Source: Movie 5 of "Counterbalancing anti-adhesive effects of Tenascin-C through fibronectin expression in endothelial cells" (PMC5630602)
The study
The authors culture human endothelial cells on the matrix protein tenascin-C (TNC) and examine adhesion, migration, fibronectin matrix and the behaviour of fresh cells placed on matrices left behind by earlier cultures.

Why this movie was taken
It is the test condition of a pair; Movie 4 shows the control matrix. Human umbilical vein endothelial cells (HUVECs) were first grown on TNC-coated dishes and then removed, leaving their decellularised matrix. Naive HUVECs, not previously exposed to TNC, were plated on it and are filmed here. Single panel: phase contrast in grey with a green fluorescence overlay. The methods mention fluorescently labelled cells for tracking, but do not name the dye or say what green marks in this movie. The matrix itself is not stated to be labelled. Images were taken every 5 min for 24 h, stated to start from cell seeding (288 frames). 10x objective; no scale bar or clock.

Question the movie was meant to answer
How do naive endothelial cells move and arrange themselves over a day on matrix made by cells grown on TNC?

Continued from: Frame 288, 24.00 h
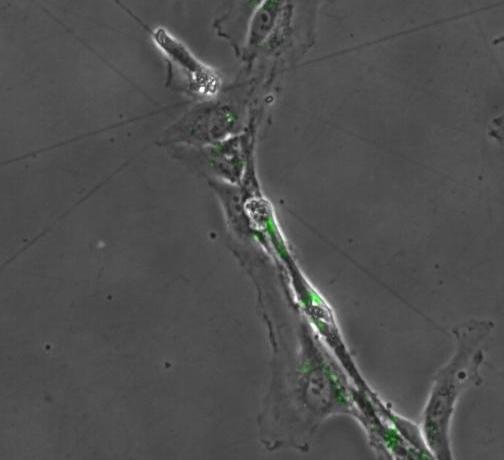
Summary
Endothelial cells balance grip on the matrix, actin-driven protrusion, actomyosin contraction and attachment to neighbours. Here that balance turns scattered cells into a cord. At 0 h, most were already spread, several of them stellate. By 2–5 h they polarised, sent out long processes and joined into strands. Around 5.3–6.2 h, links failed abruptly and cells shortened toward remaining contacts, suggesting tension across the network. A small ring with smooth, concave edges formed by 9.03 h and came apart by 9.87 h as one cell released it, and strands then enclosed a larger opening. Cells traded places along these strands until about 17 h, when that opening collapsed. The outer branch broke free at about 18.4 h and neighbouring strands merged by about 20.4 h. Cells divided at about 2.5, 8.4, 19.7 and 21.5 h, and daughters re-spread quickly; the first pair separated rather than staying together. At 24 h a narrow, tensed cord remained, with cells still moving along it. The share of the field covered by cells fell from about 30% over the first 8 h to about 21% over the last 8 h, while shared alignment rose from about 0.15 to 0.53 (0 random, 1 parallel).

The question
Naive cells on this matrix attach, migrate and divide, but in this field they never form a sheet. They shift from isolated stellate and spindle cells (0 and 5.85 h), through a network with gaps (9.03 h), to aligned cells in a cord (17.31 and 24.00 h). Contacts break and reform, and some cells still spread broadly, so the matrix does not prevent spreading. In the control field (Movie 4), cells neither form a sheet nor gather into a cord: at 24 h they lie scattered, joined mainly by long processes, and their shared alignment stays near 0.2. That contrast agrees with an effect of TNC conditioning but does not prove it, because each condition is one field and the control starts with fewer cells. Matched density and more fields are needed. The deposited protein is unlabelled, so what guides the cells cannot be seen.

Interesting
First, cells cluster in a cord while leaving open matrix beside them at 24 h, unlike the scattered control cells. Cell–cell attachment may outcompete cell–matrix grip, or hidden matrix tracks may guide them. The pattern is clear here; the cause is uncertain. VE-cadherin blockade, fibronectin staining and traction force microscopy on both matrices would help.

Second, thin strands left by separating cells may act as return routes. A cell that withdrew until about 10 h was followed by one, probably the same, that sent a thick process back along its strands by about 10.5 h and moved its body down them from 11.04 h. I am moderately confident of the path, less so of the cell's identity, which is lost at the field edge, or that the strands guided it. Membrane and matrix labels with laser cutting could separate retraction fibres from matrix tracks.

Third, the cell dividing at 19.57–19.74 h kept tapered ends and split along the cord, and the one dividing at 21.49 h also split along it, so tension or residual adhesion may orient the spindle and lengthen the cord. In other cells, retraction fibres guide spindle position (PMC7614879). These are only two cases. Chromosome and tubulin reporters, many divisions and mild actomyosin inhibition could test it.

